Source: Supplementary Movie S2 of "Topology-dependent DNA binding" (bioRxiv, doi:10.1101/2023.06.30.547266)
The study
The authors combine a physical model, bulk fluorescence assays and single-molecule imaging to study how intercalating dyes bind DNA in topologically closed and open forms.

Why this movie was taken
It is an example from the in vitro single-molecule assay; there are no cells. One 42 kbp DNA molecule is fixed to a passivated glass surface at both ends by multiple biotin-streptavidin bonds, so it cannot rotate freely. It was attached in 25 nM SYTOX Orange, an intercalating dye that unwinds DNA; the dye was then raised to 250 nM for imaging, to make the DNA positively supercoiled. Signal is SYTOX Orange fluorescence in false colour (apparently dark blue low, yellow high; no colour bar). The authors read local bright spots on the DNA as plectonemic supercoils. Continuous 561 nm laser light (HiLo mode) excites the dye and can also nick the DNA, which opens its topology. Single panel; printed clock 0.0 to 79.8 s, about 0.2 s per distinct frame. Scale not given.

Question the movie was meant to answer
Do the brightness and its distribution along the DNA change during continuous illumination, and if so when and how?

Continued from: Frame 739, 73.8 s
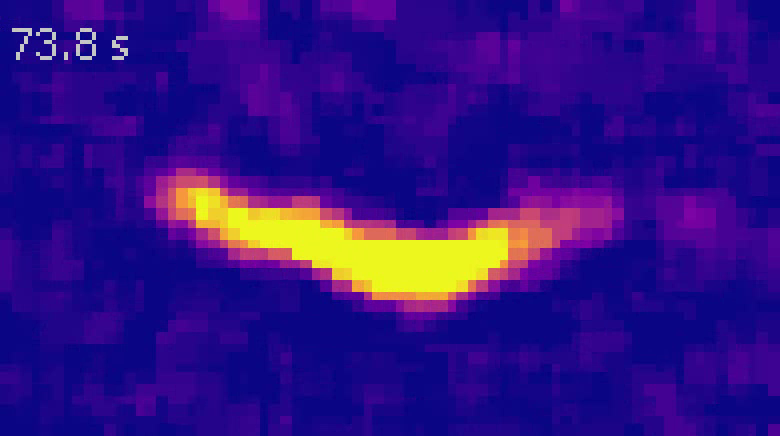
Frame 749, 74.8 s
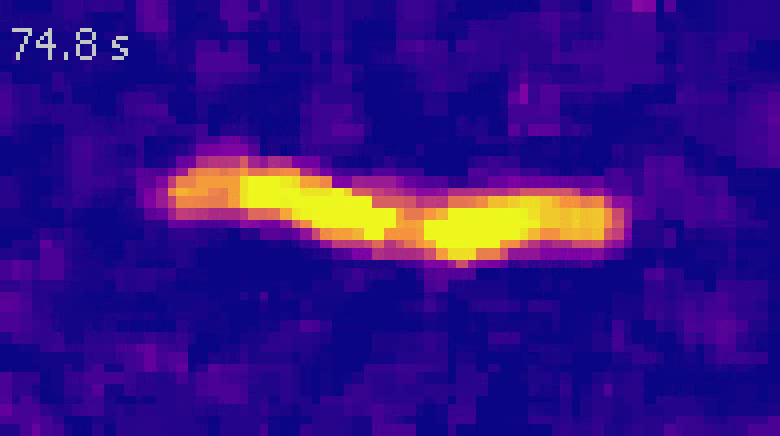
The DNA remains relaxed and dye-rich, about 35 s after the probable nick, and its slack keeps redistributing within fractions of a second. The deep V at 73.8 s shallows by 74.0 s and decays over the next second, while its dim anchor end is well stained again by 74.2 s. This supports thin packing or defocus there, because so quick a recovery probably leaves little time for SYTOX Orange to rebind.

By 74.4 s the helix is nearly straight, with one bright stretch over much of the span. At 74.6 s it kinks sharply near mid-span, with the excess at the apex and along one adjoining arm. By 74.8 s the kink has opened out, and the apex region has become a narrow weaker gap between two bright stretches. Loosely bunched slack would disperse this way. A small residual plectoneme could also move or dissolve, but no compact spot beside a lasting dark half returns. The signal summed over the molecule stays within its usual scatter.

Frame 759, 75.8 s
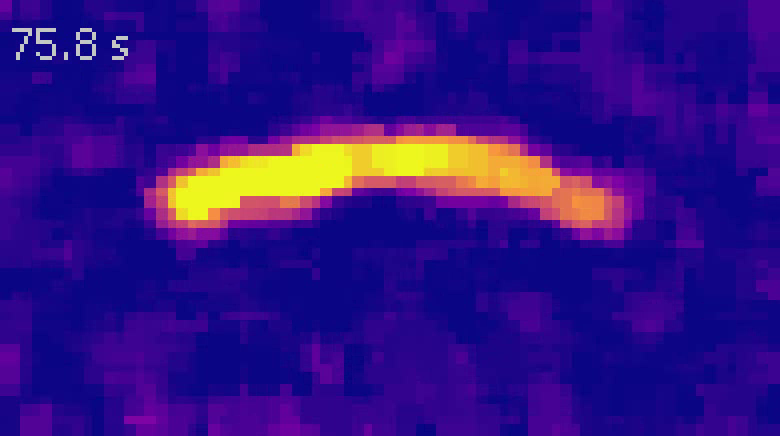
The DNA stays relaxed and dye-rich, about 36 s after the probable nick, and a modest share of its slack shifts from one half to the other. At 75.2 and 75.4 s the two halves carry nearly equal dye signal: the helix forms an S, with a bright stretch in its crest and another in the trough beside one anchor. By 75.6 s that anchor's end is weakly stained and the longer stretch lies in the opposite half, which holds about 56% of the signal. At 75.8 s the molecule arches, with bright duplex from the opposite anchor to about mid-span.

One end thins as the other half gains, as expected if thermal motion passes spare contour along the helix. The total also dips at 75.6 s, so some defocus probably adds to the dimming. The narrow weaker gap changes place between 74.8 and 75.8 s, so it is unlikely to mark a fixed lesion or a site lacking SYTOX Orange. The dimmer half remains well stained at 75.8 s and the excess is extended, so this does not suggest renewed supercoiling.

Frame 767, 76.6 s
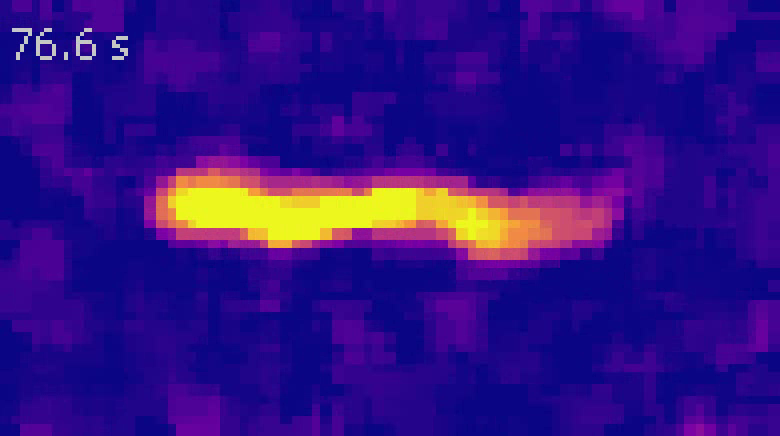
The DNA stays relaxed and dye-rich, about 37 s after the probable nick, and its slack leaves one anchored end and returns to it within less than a second. The end that held the long bright stretch at 75.8 s still has a bright patch at 76.2 s, while a second stretch has gathered just beyond mid-span, where the duplex had thinned to a narrow gap 0.2 s earlier. By 76.4 s the helix is nearly straight with one central stretch about a third of the span long, and both flanks are weaker. At 76.6 s it undulates gently, strongly stained from the first anchor to about two-thirds along, with the other end thin.

The gap's rapid filling again argues against a site lacking SYTOX Orange. The central stretch could include a residual plectoneme, but it spreads within 0.2 s and its flanks stay stained, so thermally moving slack is likelier. The stronger signal at 76.6 s only returns to the usual relaxed level after a dip at 76.4 s, so it is refocusing or reshuffling, not dye gain.

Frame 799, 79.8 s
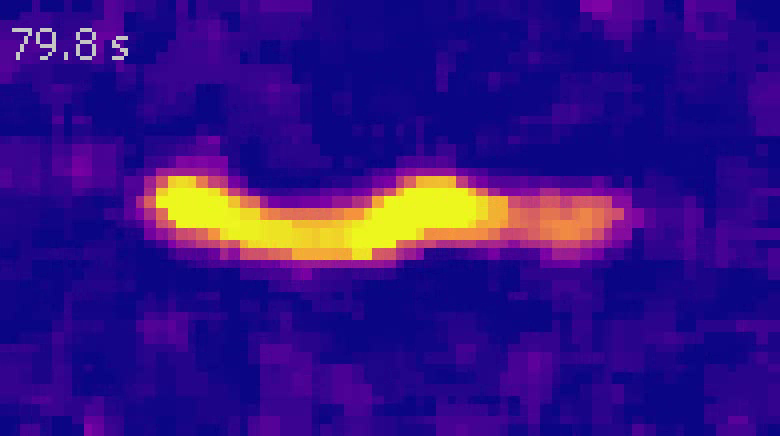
The DNA stays relaxed and dye-rich to the end of the movie, about 40 s after the probable nick, while its slack keeps moving. The end that was thin at 76.6 s is strongly stained by 77.2 s, when the helix forms an S. By 78.2 s a long bright stretch fills mid-span and the opposite end thins, but that end is bright again at 78.8 s. At 79.8 s the helix bends into a trough and crest, with the first end weaker but still stained.

Across the movie, the one lasting change is therefore the switch from mobile compact spots on weaker DNA to brighter, extended staining. The spots disperse between 38.8 and 39.0 s, the molecule brightens by 39.8 s, and a small further gain follows by about 43.2 s, to at least one and a half times the supercoiled level. Averaged over time, staining along the helix is also more even afterwards, as reported for other photo-nicked molecules (PMC6301789). A single-strand cut that releases positive torsion and permits more SYTOX Orange binding explains these changes. The cut itself is not visible, and an anchor reduced to one swivelling bond could act similarly. The summed signal then shows no downward trend to the end, so dye exchange probably offsets bleaching, though saturation could hide a slow loss.

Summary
A DNA molecule anchored so that its ends cannot swivel keeps its linking number while both strands are intact. SYTOX Orange unwinds the helix as it intercalates, so raising the dye should drive compensating positive supercoiling, and that torsion should resist further binding. From 0.0 to 38.8 s the molecule behaved as closed: one to four bright spots, read as plectonemes, slid, traded length, divided and merged, often leaving one half dim, while the summed signal stayed level.

The spots dispersed between 38.8 and 39.0 s, and between 39.6 and 39.8 s the whole molecule brightened. From then to 79.8 s the excess signal lay mainly in extended, rapidly shifting stretches, while the helix bent into arches, V and S shapes between its fixed ends. A laser-induced nick probably let the helix swivel, turning plectonemes into slack and allowing more dye to bind. Later fluctuations look like thermal motion of that slack. The molecule still spanned both anchors at the end, so no double-strand break was evident.

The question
Yes: brightness and its distribution both change, lastingly. The distribution changes first, when compact spots disperse by 39.0 s. Brightness then jumps by 39.8 s to about 1.4 times its earlier level, and rises slightly more by about 43.2 s, to about 1.5 times. These are minimum values, because much of the relaxed molecule is saturated. Before, mobile spots sit on weaker DNA (0.0, 25.0, 38.4 s). After, most of the length is brighter, with extended stretches (41.2, 56.8, 79.8 s). Staining still fluctuates, and one end can be weak (79.8 s). A reversible dimming at 65.8 s is probably mostly loss of focus.

The movie answers when and how clearly, but its cause only partly. The nick is inferred, and a swivelling anchor could act similarly. In the companion movie of negatively supercoiled DNA the spots also vanish but the molecule dims, so continuous laser light does not simply brighten DNA; the direction fits torsion controlling dye binding. Other groups also see the spots vanish on photo-nicking (PMC6301789, PMC13365190). One molecule cannot show how typical this is.

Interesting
1. Before the nick, some spots slid through intermediate positions (11.8 to 13.0 s, and 15.2 to 16.8 s), while at 6.8 and 18.4 s one grew elsewhere as another faded. Sliding and length exchange probably both occur. The imbalance between halves persisted for about a second, against about 0.3 s after the nick, although saturation blunts the later value. Moderately sure. Faster, unsaturated imaging at several salt concentrations and extensions could give the rates.

2. Sideways bends grew about 2.5-fold after the nick, and the widest lasted about 3 s (53.2 to 56.4 s and 57.4 to 60.8 s) while shorter ones changed within 0.2 to 0.4 s. Contour freed from plectonemes, plus lengthening by intercalation, could explain this. The first unusually deep bow came with the brightening (40.2 s), not with the loss of spots, which hints at intercalation. Moderately sure of the slack, less of its source. Compare bends in closed and pre-nicked DNA across dye concentrations.

3. Spots were lost up to 0.8 s before the molecule brightened. Torsion may be released quickly while dye rebinding takes longer, but earlier dispersed spells lasted up to 0.6 s, so one event cannot prove a delay. Low confidence. Align many nicking events on spot loss and measure the delay at several dye concentrations.

4. The bright state lasted about 40 s without a downward trend. Dye exchange may replace bleached SYTOX Orange, and further nicks would be silent unless close together on opposite strands. Low confidence, because saturation hides slow loss. Measure raw intensity after washing out free dye, and nick-to-break intervals at different laser powers, with and without oxygen scavengers.

